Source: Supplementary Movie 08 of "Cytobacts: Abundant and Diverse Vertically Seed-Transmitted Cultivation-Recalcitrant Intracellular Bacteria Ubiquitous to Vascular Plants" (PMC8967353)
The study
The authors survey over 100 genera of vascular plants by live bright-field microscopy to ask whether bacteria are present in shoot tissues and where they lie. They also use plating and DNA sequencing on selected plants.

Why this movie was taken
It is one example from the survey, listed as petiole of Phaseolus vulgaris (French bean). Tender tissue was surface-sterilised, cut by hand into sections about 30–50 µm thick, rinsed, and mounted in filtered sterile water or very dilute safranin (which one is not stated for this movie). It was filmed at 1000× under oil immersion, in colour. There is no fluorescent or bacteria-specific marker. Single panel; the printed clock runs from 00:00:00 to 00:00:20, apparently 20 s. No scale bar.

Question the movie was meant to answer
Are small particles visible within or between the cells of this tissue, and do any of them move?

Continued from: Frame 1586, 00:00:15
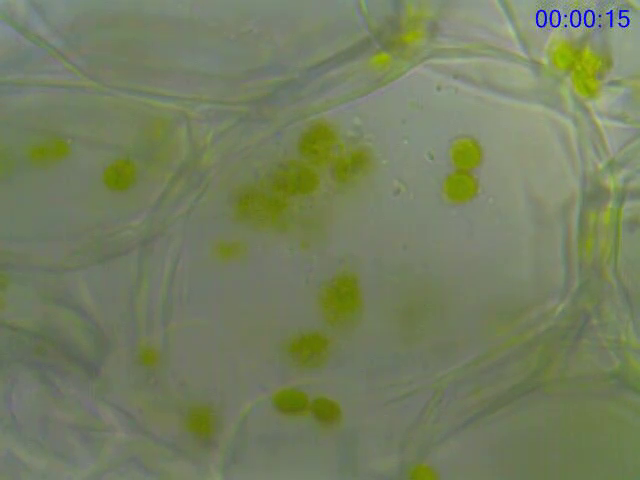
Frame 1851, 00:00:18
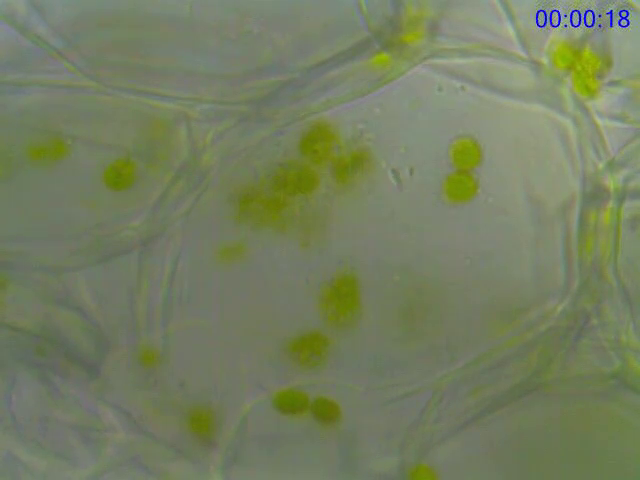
The small bodies turn and wander through loose fluid while the chloroplasts stay still. This is the strongest evidence so far for true Brownian motion, because the chloroplast pair and the walls keep nearly constant focus for about three seconds. Between the upper chloroplast group and the pair, the long rod swings from oblique to upright, then settles steeply tilted. The small dark body beside it separates again by about 00:00:16, confirming two particles. A neighbouring short rod turns from oblique to nearly level, rounds up as if end-on, and finally stands almost upright, ending about 0.7 of a chloroplast's width nearer the long rod. Two rods turning differently, with no matching drift in nearby particles, argue against streaming or bulk flow.

The short rod's path reverses on the way, and its mean squared displacement grows roughly in step with elapsed time, as for diffusion rather than a swimming run, although very weak motility cannot be excluded. Under the upper wall, the rod seen there before stays in its neighbourhood: it lies level, fades, returns tilted, turns upright and then rounds and pales, probably tipping end-on or moving slightly in depth since focus hardly changes. The distinct rods fit non-swimming bacteria well, but released mitochondria remain possible, and the loose fluid could be vacuolar sap or mounting water.

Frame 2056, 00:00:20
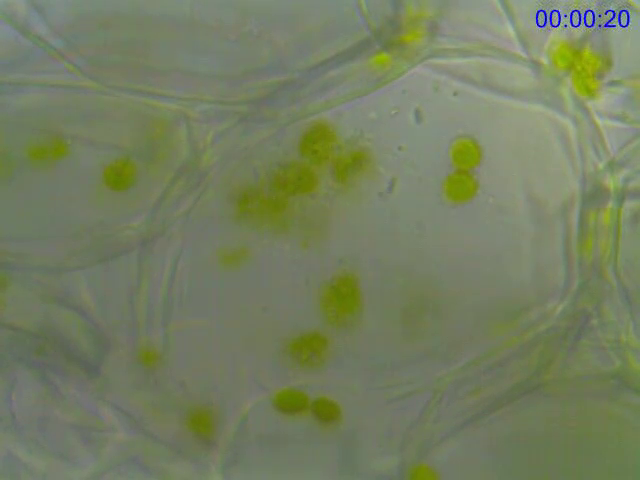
The small rods keep tumbling in loose fluid while the chloroplast pair and walls hold both place and focus, so true Brownian rotation is now well supported. Under the upper wall, a faint oval becomes a nearly level rod, swings upright and then tips slightly past vertical in a little over a second, shifting about a third of a chloroplast's width from the wall. A level rod could have looked oval while tipped in depth.

Beside the upper chloroplast group, the short rod first stays clearly separate from the long one and turns on its own. It then closes up to its end and pales, and a small pale body remains resolvable there, so it has probably tipped or left the focal depth rather than merged. The long rod, about half a chloroplast's width in length, turns from upright to nearly level and back to steep, with a fainter body below it for about a second; this favours separate particles near each other rather than a joined pair.

Nothing swims or streams through the clip's end. Small particles are present and moving, apparently within this cell, and their distinct rod shapes fit non-swimming bacteria, but released mitochondria or contaminants from cutting remain possible without a specific marker.

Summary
A large, thin-walled parenchyma cell of the petiole fills the view. In an intact cell of this type, a thin cytoplasm lines the wall around a vacuole, and streaming can carry organelles along it. Chloroplasts sharpened at different depths as the focus changed, which fits that layout, but from 00:00:00 to 00:00:20 none was carried along. The touching pair faded and returned in the same place around 00:00:09, and its neighbours also kept their positions. The chloroplasts may be anchored, or streaming may have stopped after cutting; the clip does not show whether the cell was alive or intact.

A small speck wandered within the first second, rods became clear from about 00:00:02, and two had turned by 00:00:03. Changing focus obscured much of the movement until about 00:00:13, although turning was also visible near 00:00:05 and 00:00:09. From then to 00:00:20, with focus steadier, rods tumbled separately and wandered while the chloroplasts stayed still. Thermal Brownian motion in loose fluid, either vacuolar sap or mounting water, best explains this.

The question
Partly answered. Small particles are visible, apparently inside the large cell, and some move. The rods shown at 00:00:20, and their turning between 00:00:13 and 00:00:20, are the best evidence; the still frames at 00:00:05 and 00:00:09 show particles in the same region. Their motion is local tumbling and wandering, with no swimming run, although very weak motility cannot be excluded. Particles between cells are not established: specks appeared in the left neighbour's region and beside the corner chloroplasts, but their exact compartment is unclear. Rod shape fits non-swimming bacteria, and Brownian-like motion does not count against bacteria (PMC4038436). Released mitochondria, small crystals of the kind many plants form in vacuoles (PMC5432768) or contaminants from cutting remain possible.

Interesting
1. One rod ended about 0.7 of a chloroplast's width away in about 2.6 seconds (00:00:15 to 00:00:18), and its mean squared displacement roughly doubled as the time interval doubled, as for diffusion. If chloroplasts here are about 5 µm wide, it diffused at about 0.9 µm²/s and the rod under the upper wall at about 0.3–0.5 µm²/s, which suits a micrometre-sized body in watery fluid. Arabidopsis mitochondria wiggling beside chloroplasts travel less than 5 µm in 30 s (PMC7935954), so a tethered mitochondrion fits less well than a free body. Confidence is low to moderate with two tracks and no scale bar. Calibrated tracking, with a vacuole dye and a membrane-integrity dye, would test it.

2. Rods gathered repeatedly near the upper chloroplast group. A small body came alongside the long rod by 00:00:15 and was separate again by about 00:00:16; the short rod drew close by 00:00:18 and a small body stayed resolvable beside the long rod afterwards. This favours separate particles over a dividing bacterium, and could mean weak attraction, confinement or chance. Confidence is low. Three-dimensional tracking, a DNA stain, a mitochondrial dye and bacterial FISH could separate these.

3. Two chloroplasts stayed in contact throughout, and the lowest two also lay nearly touching. They could be recent division products or neighbours held together by cytoplasm. I am confident of the first pair's contact but unsure of its cause. Hours-long imaging of intact tissue, with labelled FtsZ (the chloroplast division protein) and actin, would test both.

